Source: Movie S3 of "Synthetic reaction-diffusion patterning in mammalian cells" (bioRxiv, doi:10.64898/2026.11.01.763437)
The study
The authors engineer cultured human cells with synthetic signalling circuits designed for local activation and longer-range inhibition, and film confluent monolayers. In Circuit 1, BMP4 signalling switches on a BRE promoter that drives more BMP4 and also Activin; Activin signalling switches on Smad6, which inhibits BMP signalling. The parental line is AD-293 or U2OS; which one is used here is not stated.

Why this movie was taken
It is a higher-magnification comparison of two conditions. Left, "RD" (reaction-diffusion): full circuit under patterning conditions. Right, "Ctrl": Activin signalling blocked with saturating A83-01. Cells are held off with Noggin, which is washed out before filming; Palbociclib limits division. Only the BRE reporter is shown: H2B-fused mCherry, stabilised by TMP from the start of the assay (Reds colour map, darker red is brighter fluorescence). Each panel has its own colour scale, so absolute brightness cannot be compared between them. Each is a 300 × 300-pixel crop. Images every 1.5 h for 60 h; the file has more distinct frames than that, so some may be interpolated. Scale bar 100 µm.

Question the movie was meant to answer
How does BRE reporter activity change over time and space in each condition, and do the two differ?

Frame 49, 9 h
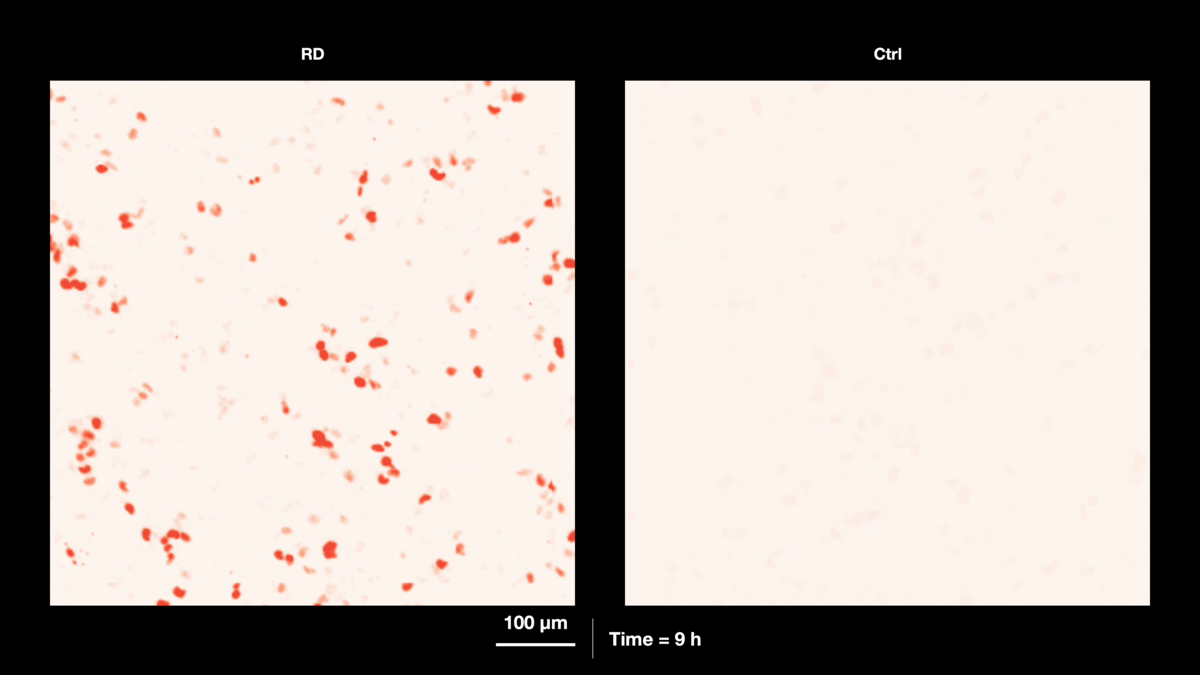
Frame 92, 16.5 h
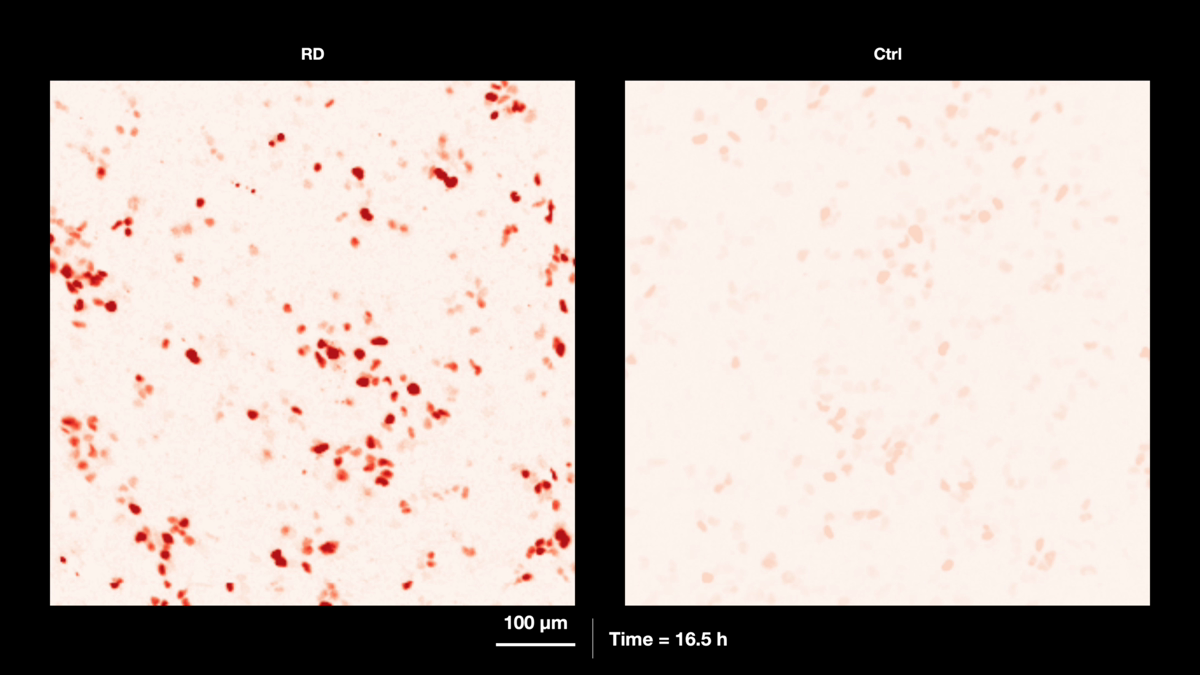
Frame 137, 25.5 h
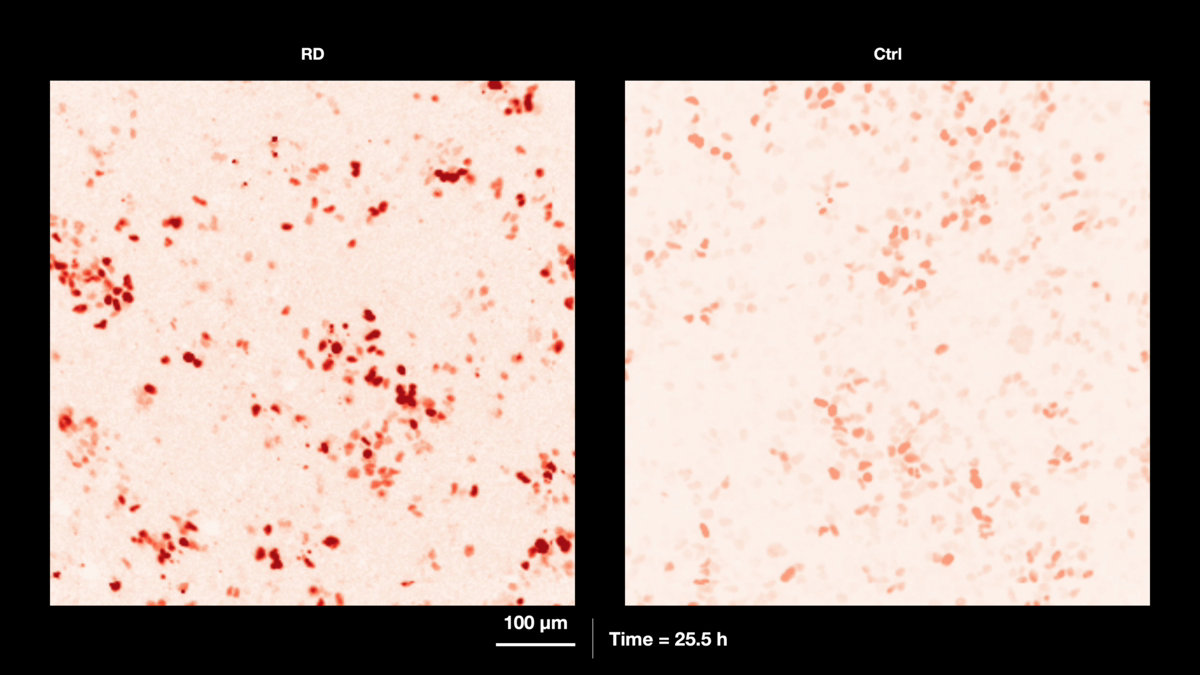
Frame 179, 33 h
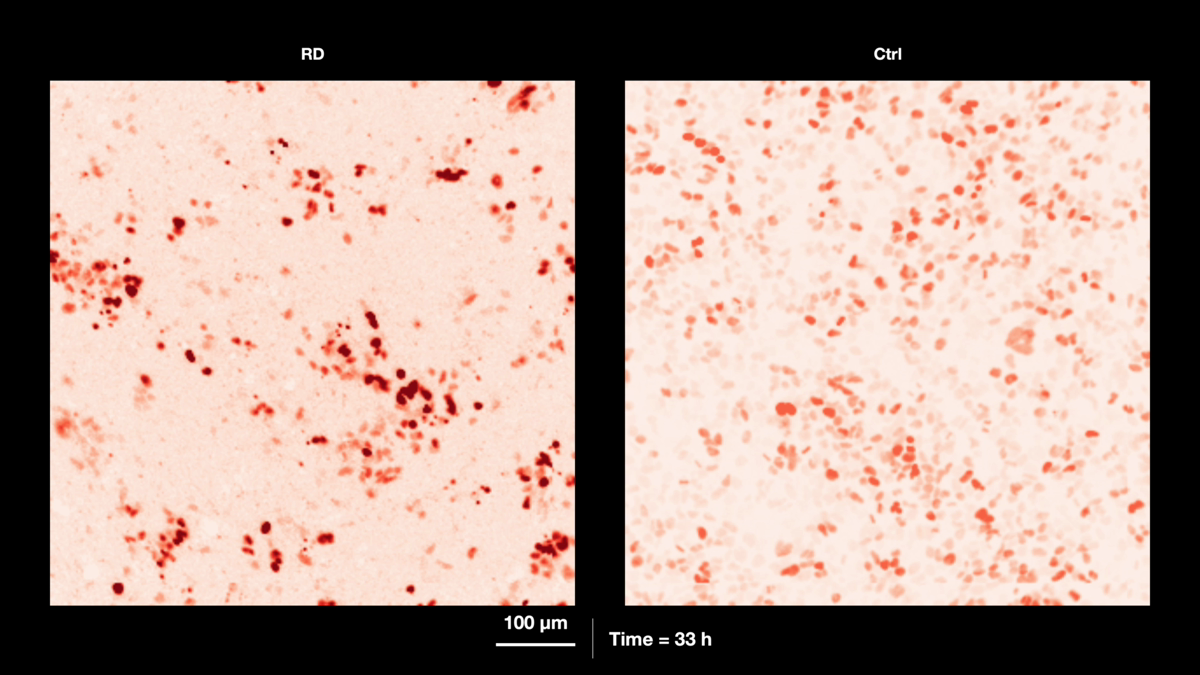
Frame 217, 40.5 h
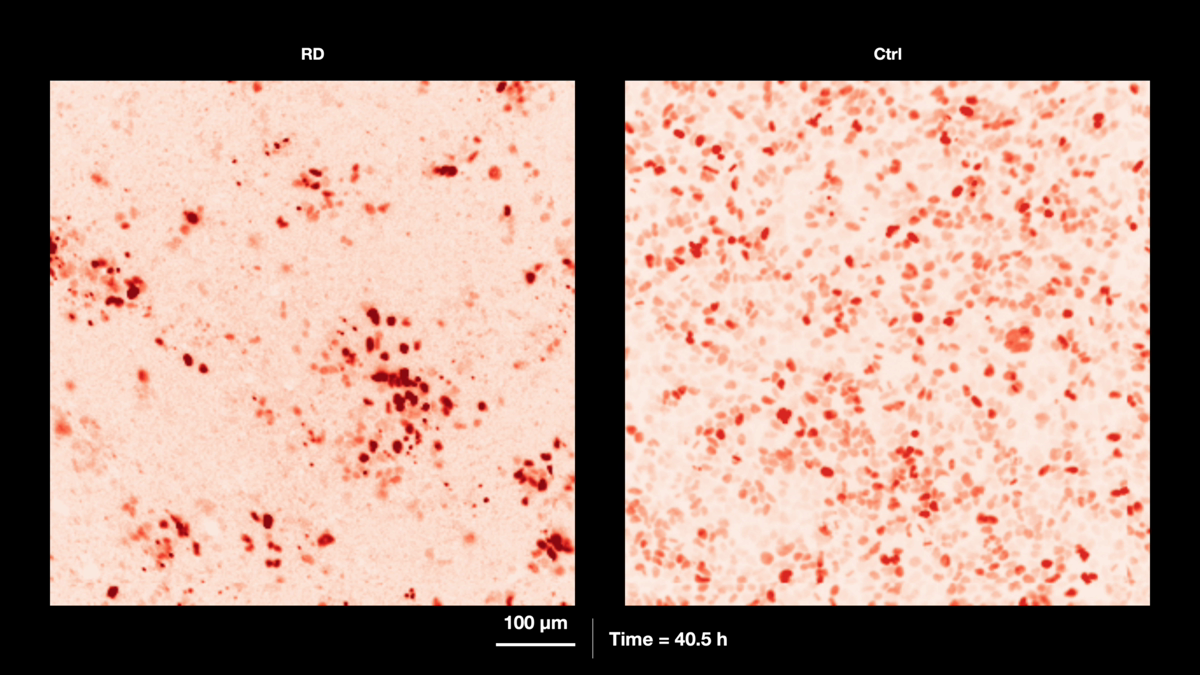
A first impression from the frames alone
Removing the inhibitor appears to delay activation: RD starts early, while Ctrl starts slowly and overtakes later. Seen: RD has many strong nuclei by 9–12 h. Ctrl nuclei are barely visible then and rise most steeply around 30–38 h, so Ctrl is late even relative to its own final level. Absolute comparison is invalid here because the scales differ, but the earlier notes report from the fixed-range Movies S1 and S2 that RD is brighter at first and Ctrl overtakes by about 33–40 h. A design in which Activin only brakes BMP signalling through Smad6 predicts that blocking Activin should leave early activation equal or faster. Inference: saturating A83-01 may partly inhibit BMP type I receptors, Activin signalling may transiently help SMAD1/5 or BRE activity before Smad6 builds up, or the sheets may differ in residual Noggin, density or starting state. If the drug is responsible, Ctrl is not simply RD without the brake.

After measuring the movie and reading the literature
Sheet with inhibitor blocked lights later, then overtakes
In one pair of filmed wells, engineered cells whose inhibitory signal was blocked by a drug switched on about eight hours later than full-circuit cells and then overtook them, but the two wells came from different experiments, so what caused the delay is untested.

Why would a sheet whose inhibitor is blocked start later than one with its inhibitor intact? The cause cannot be tested here: only one RD well and one control well are shown, from different experiments (TRP734 and TRP776), and the files allow no independent BRE comparison.

The timing itself is real in this pair. In Movie S3 RD is strongly lit by 9-12 h while Ctrl is barely above black. Separate colour scales exaggerate this, so I measured the same wells on the fixed red scale of Movies S1 and S2. At 9 h the 99.9th percentile is 100 in RD and 17 in Ctrl. Mean red crosses at 25.5-27 h, earlier than the reader's 33-40 h, and Ctrl ends more than three-fold brighter. At 9 h 16 of 16 RD tiles exceed 16 of 16 Ctrl tiles, and Ctrl reaches a given bright area 8-9 h later at 4 of 4 thresholds.

The late half fits the intended biology. RD growth falls after about 15 h while Ctrl continues, as expected if Smad6 restrains BMP output; Activin lowers BRE output in the open-loop test.

The early half is not explained by the circuit. In the published equations Smad6 only reduces production, so from identical starts an uninhibited sheet should not lag (inference). Patterning medium also contains DMH1, a BMP inhibitor, at doses not given for these wells. RD begins with 25 bright objects against 3, but only 3 of the 25 brighten, so they are poor candidates for seeds. With them masked, the lag is 1.4-3.3 h at 3 h and over 8 h by 7.5 h. This speaks against a pure clock offset and suggests a slower early rise, on low counts. DMH1, density, residual Noggin or A83-01 acting on BMP receptors could each do that; none is measured.

Activin helping BRE is less likely: Activin alone does not raise BRE in fig. S3A, though an early transient is untested. In Movie S5 A83-01 lowers early and raises late signal in 5 of 5 rows. That favours a drug effect, but the reporter is the very branch the drug blocks.

The paper says only that control activation was evident by 7.5 h. Fig. 2C images look rescaled at each time, while its profiles show the slower start without comment. Nearest opened work, PMC6303393, has a similar sparse-then-spreading activator-only sheet, without this comparison in the passages read.

My judgement: a real difference between two wells, most likely a run or medium confound (about 60%). I use 'artefact' in that sense, not as a false measurement. A drug effect stays possible at about 22%. The remaining control and RD movies, compared for onset with stated doses, would decide.

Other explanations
1. A83-01 at the undisclosed saturating dose partly inhibits BMP receptors (about 15%). For: slower early rise over the whole field; S5 shows a dose-graded early reduction on one plate (5 of 5 rows), though in ARE. Against: Ctrl ends brighter. Not tested; my search returned no direct data for A-83-01.
2. Activin or TGF-beta input helps early BMP/BRE output before Smad6 builds up, and the drug removes it (about 10%). For: activins can activate SMAD1/5/8 through ALK2 in some cells (PMC7225989, abstract). Against: in fig. S3A Activin without BMP4 leaves BRE near baseline, and with BMP4 does not raise it (by eye from the heatmap); fig. S4A shows Activin lowering mCherry. Endpoint data, so a brief early effect is not excluded.
3. The published circuit alone gives the delay (under 3%). In the published equations Smad6 only reduces BMP-responsive production, so from the same start and parameters the uninhibited sheet should not fall below the inhibited one. My inference; no simulation run.
4. Display or imaging difference between runs (about 5%). Separate scaling exaggerates S3, but the effect persists on the shared S1/S2 range. A constant gain difference cannot make the curves cross; exposure and background handling across runs are not stated.
The remainder is unassigned.

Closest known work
Nearest opened paper: PMC6303393 (passages read), synthetic Nodal-Lefty HEK293 sheets. Same: an activator-only circuit starts from about 10% randomly placed positive cells and spreads to neighbours, like Ctrl here. Differs: activator-only is built genetically, without a receptor-kinase drug; the passages read do not compare onset with the full circuit. Left as new: only the two-well timing difference, whose cause is unknown.
PMC8855587 (abstract; opened in a check, none of my search terms matched): activin and BMP type I receptors compete for ACVR2A.
PMC7225989 (abstract only): activins can signal via ALK2 to SMAD1/5/8.
PMC4467681 (abstract/title only): Activin A inhibits BMP signalling via ACVR2A/B, which predicts that blocking ligand binding would not slow BMP; a kinase inhibitor need not relieve this.
PMC5452635 (title/abstract only): TGF-beta1-induced SMAD1/5 phosphorylation needs ALK5 kinase in chondrocytes.
Only 4 searches were run; none returned a report of a BMP self-activation circuit delayed by A83-01.

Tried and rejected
Scaling as the whole story: rejected by the shared-range S1/S2 measurement. Local crop effect: rejected, 16 of 16 tiles. Objects bright at 0 h as seeds for the early RD signal: 3 of 25 brighten, and masking all of them lowers RD area at 9 h by only 3-13% across four thresholds; undetected seeds below threshold remain possible. Pure clock offset: lag is not constant once those objects are masked, with low counts. S5 as an independent repeat: at 0 DMH1 mean ARE falls from 9.4 to 0.4 across 0-120 nM A83-01 at 6 h and reverses at 60 h (87 to 171), but ARE is what the drug blocks. In S5, raising DMH1 from 0 to 60 nM lowers the 6 h signal at 4 of 5 A83-01 doses and raises it at 0 nM A83-01 (9.4 to 12.8), so DMH1 could shift early signal but not in every condition. S8 lacks a drug arm.

